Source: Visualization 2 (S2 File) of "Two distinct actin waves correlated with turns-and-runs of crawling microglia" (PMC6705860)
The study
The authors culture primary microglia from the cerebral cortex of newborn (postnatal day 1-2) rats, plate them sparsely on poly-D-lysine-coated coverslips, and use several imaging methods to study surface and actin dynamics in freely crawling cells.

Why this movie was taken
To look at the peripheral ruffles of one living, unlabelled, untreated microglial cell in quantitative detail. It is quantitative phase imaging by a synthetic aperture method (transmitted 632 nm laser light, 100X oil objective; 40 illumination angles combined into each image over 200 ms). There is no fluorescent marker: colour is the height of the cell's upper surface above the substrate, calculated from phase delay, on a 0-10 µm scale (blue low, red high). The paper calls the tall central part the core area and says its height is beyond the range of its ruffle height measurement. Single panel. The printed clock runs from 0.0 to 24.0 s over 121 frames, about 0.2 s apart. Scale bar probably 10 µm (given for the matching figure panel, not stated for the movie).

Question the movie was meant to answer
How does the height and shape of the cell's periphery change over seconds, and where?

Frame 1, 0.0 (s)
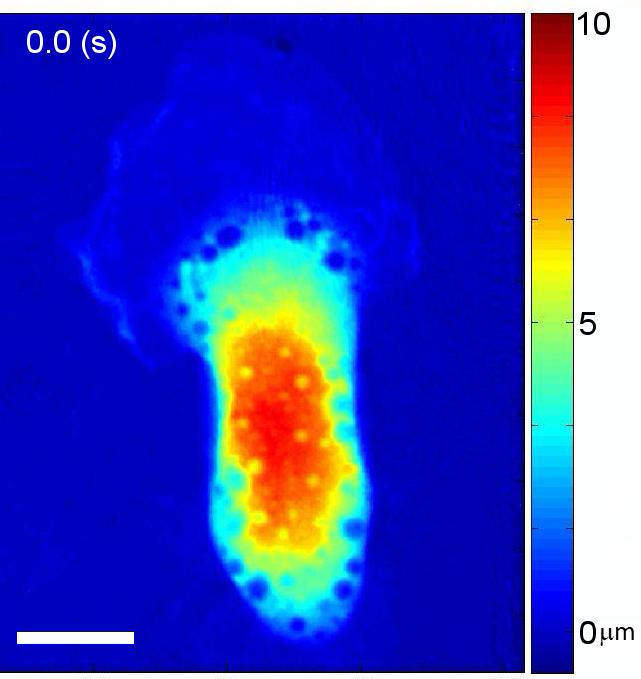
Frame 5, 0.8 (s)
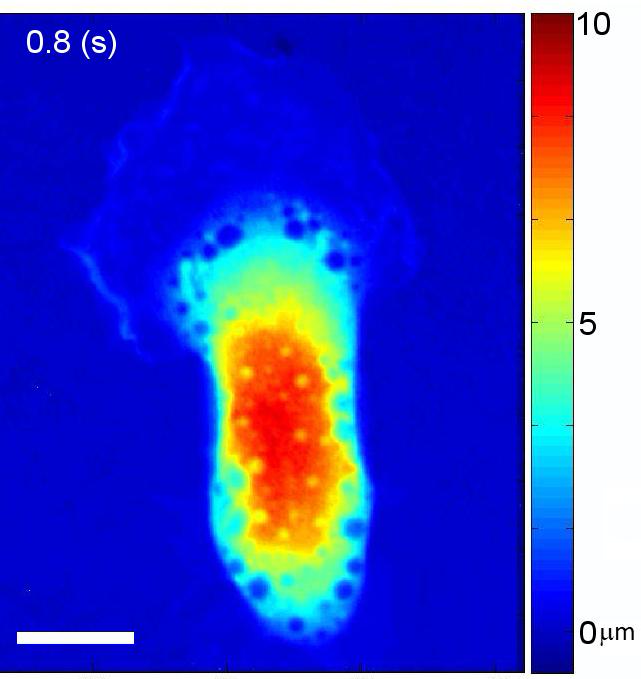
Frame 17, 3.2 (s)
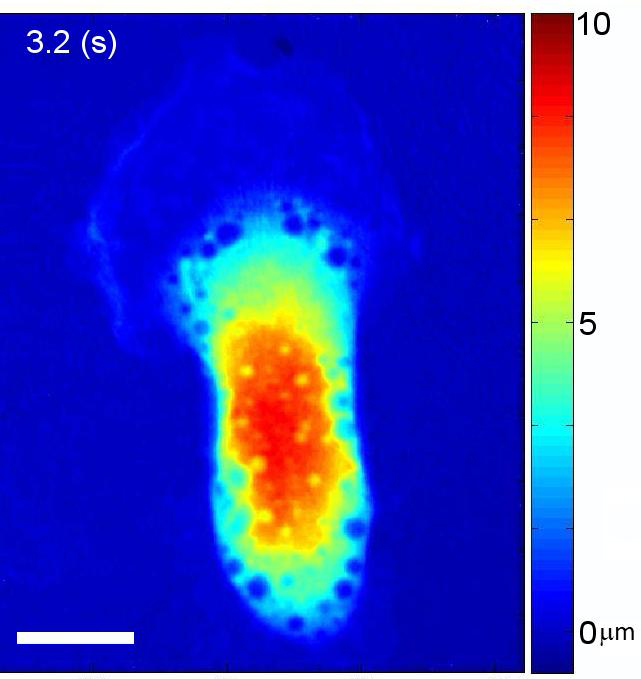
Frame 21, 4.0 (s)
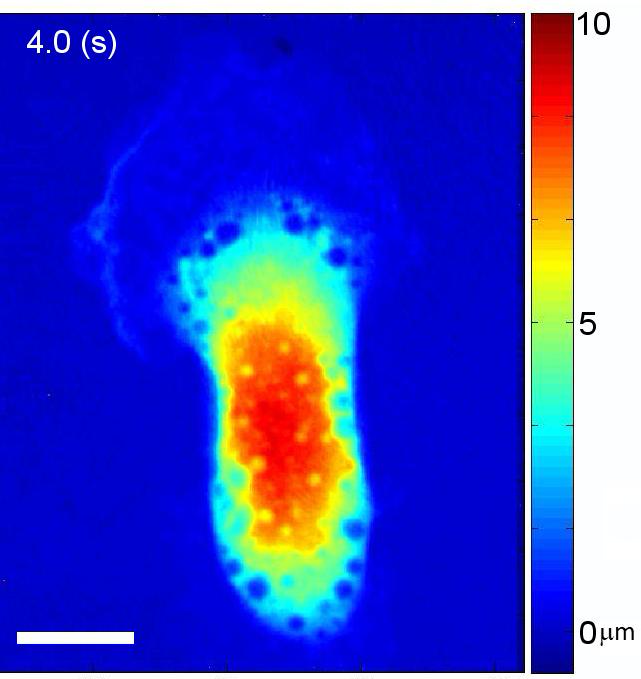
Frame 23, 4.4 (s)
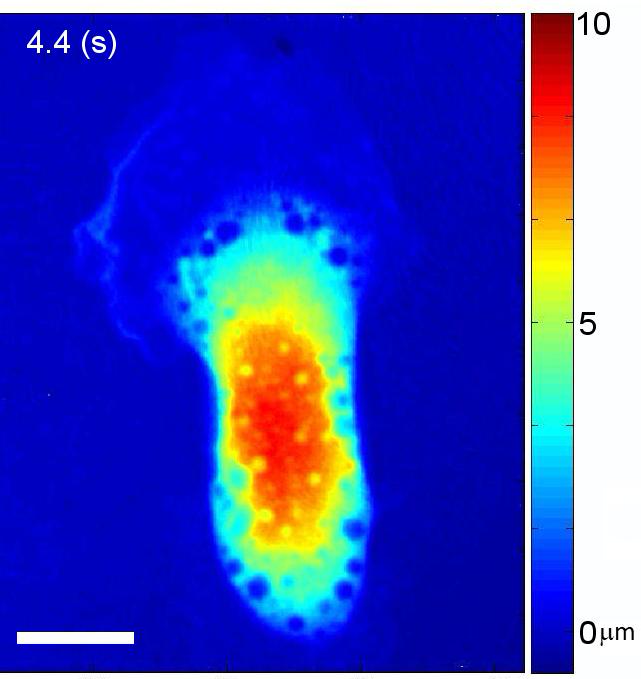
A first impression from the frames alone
The body stretches along its axis while the core gets lower: graded vacuole displacement with nearly constant nominal volume. Seen: vacuoles at the front of the body move forward by about 1-2 µm (bar taken as 10 µm), mid-core vacuoles by 0.4-1 µm, and rear ones by almost nothing or slightly backward. A fixed mark outside the cell moves about 0.1 µm. The notes also measured a core height drop of about 5%, a footprint gain of about 4% and nominal volume within about 1%. The lowering looks strongest in the rear part of the core, which loses its highest readings while the front half keeps them. Inference: the body deforms as an incompressible block pulled or flowing forward over a rear that is still attached. This is a sub-micrometre step of crawling, visible here within 24 s without any label. Core height lies outside the method's validated ruffle range, so the gradient is firmer than the flattening.

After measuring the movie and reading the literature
Front of one microglial cell outruns its rear
In the one cell measured, the front of the body moved forward about 1.4 micrometres in 24 seconds while the back barely moved, and the tall middle thinned by about 5 percent as material shifted forward, which is what ordinary crawling would look like seen unusually clearly.

Missing tests first. Adhesion, force and myosin inhibition cannot be tested in this file, the movie ends before any rear catch-up, and the one comparable movie, S3, does not repeat the result (0 of 1): its tail end advances about as far as its front. What follows is 1 of 1 cell.

A crawling cell can move its front first and its rear later. This movie may catch part of such a step in an unlabelled rat microglial cell. Its many vacuoles serve as natural markers; 45 tracks passed quality checks. In 24 s those nearest the lamella advanced a median of 1.43 µm, mid-core ones 0.91 µm and rear ones 0.06 µm. A dark mark outside the body shifted about 0.05 µm and the scale bar not at all, so this is not drift. The overall lengthening is 5.5%.

It is not an even stretch. Fitted within bands, strain runs from +14% around the mid-core to -12% at the rear (few tracks per band). The front and middle move nearly as a block and most of the lag lies across the rear half of the core.

The core also gets lower. After background subtraction its mean height falls from 7.39 to 7.00 µm, against frame scatter of 0.025 µm. Footprint grows 4%; nominal volume changes by less than 1%. At fixed positions the lowering is strongest in the rear half, as the first reader saw. Followed with the moving material it is 5-7% through the core, though that map rests on a smooth fit. Top height stays flat for about 5 s while the front is fastest, which argues against tight coupling.

Material moves with the vacuoles: about 105 of 2300 nominal cubic micrometres passed the front of the core, against 85 predicted from their displacement; the match is within 0.86-1.28 over rows 200-500 and fails near the still rear.

The interpretation needs trimming. Phase measures dry mass and hardly responds to water (stated in PMC7463699), so constant nominal volume does not show an incompressible block. Fitted area strain exceeds the thinning. Rear attachment and pulling from the front are untested.

The source paper says only that this cell 'advanced a little' and calls core height unmeasurable; Fig 2A clips it. Its centroid speeds of 2-10 µm/min fit the 2-5 µm/min seen at the front. The nearest opened paper, PMC7463699, already describes protrusion, rear retraction and mass redistribution by phase imaging in fibroblasts. What remains is a finely resolved displacement and thinning record over 24 s in one microglial cell: real, but a new case of a known kind.

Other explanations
1) Stage drift or scale change, about 1%. Against: fixed mark about 0.05 µm, scale bar 0, rear near still.
2) Phase background or display artefact making the core drop, about 4%. For: single-frame background jumps up to about 0.15 µm. Against: the drop survives plane subtraction at about 15 residual SD.
3) Vacuole transport through a static body, about 5%. Against: optical mass moves forward by a similar amount. For: the match fails behind row 525, where little moves.
4) Roll or tilt of the body, about 8%. For: projection has no depth; left-rear bulge and sideways motion of some tracks; mismatch of strain and thinning. Against: front margin advances and mass moves forward.
5) A local rearrangement or contraction of the rear rather than a crawling step, about 5%. For: rear band strain -12%, mixed rear directions. Against: the largest motion is at the front.
6) Focus drift, about 2%. Against: integrated phase steady within 1% and graded motion.
Rear-driven pressure versus front pulling cannot be separated within the best explanation.

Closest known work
Nearest opened: PMC7463699 (passages), quantitative phase imaging of fibroblasts. Same: migration as front protrusion, rear retraction and body translocation; flattening; elongation when the tail fails to retract; phase proportional to dry mass and invariant to water content. Differs: fibroblasts, spreading, no internal displacement field. Left as new: only the vacuole displacement field plus thinning within 24 s in one microglial cell.
PMC6705860 (source, opened): same movie; advance and pulsatile centroid motion, no internal deformation.
PMC6391022 (passages): cytoplasm redistributes into blebs at unchanged cell volume in zebrafish germ cells; fluorescence, other protrusion type.
Not opened, abstract only: PMC9005622 (phase velocimetry of mass flow within cells), PMC5155589 (locomotion contributes to particle motion in Acanthamoeba), PMC3110194 (zigzag crawling).

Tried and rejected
Rejected: drift; background as the sole cause of the core drop; vacuole-only movement; incompressibility from constant nominal volume; an even stretch along the body (band strains differ in size and sign); nuclear stretching (nucleus not identified). The claim that the front half keeps its height holds only at fixed image positions. Side-edge tracks jumped and were excluded. Dense flow on S3 gave implausible strains and was discarded. Thresholded front-edge position jumped when ruffles joined the mask and was not used. Not run: strain with a localised (step-like) displacement model, and a check of S4 flow on known motion; the 40 calls are spent. Ten searches found no report of this deformation in crawling microglia, in open papers by title and abstract only.

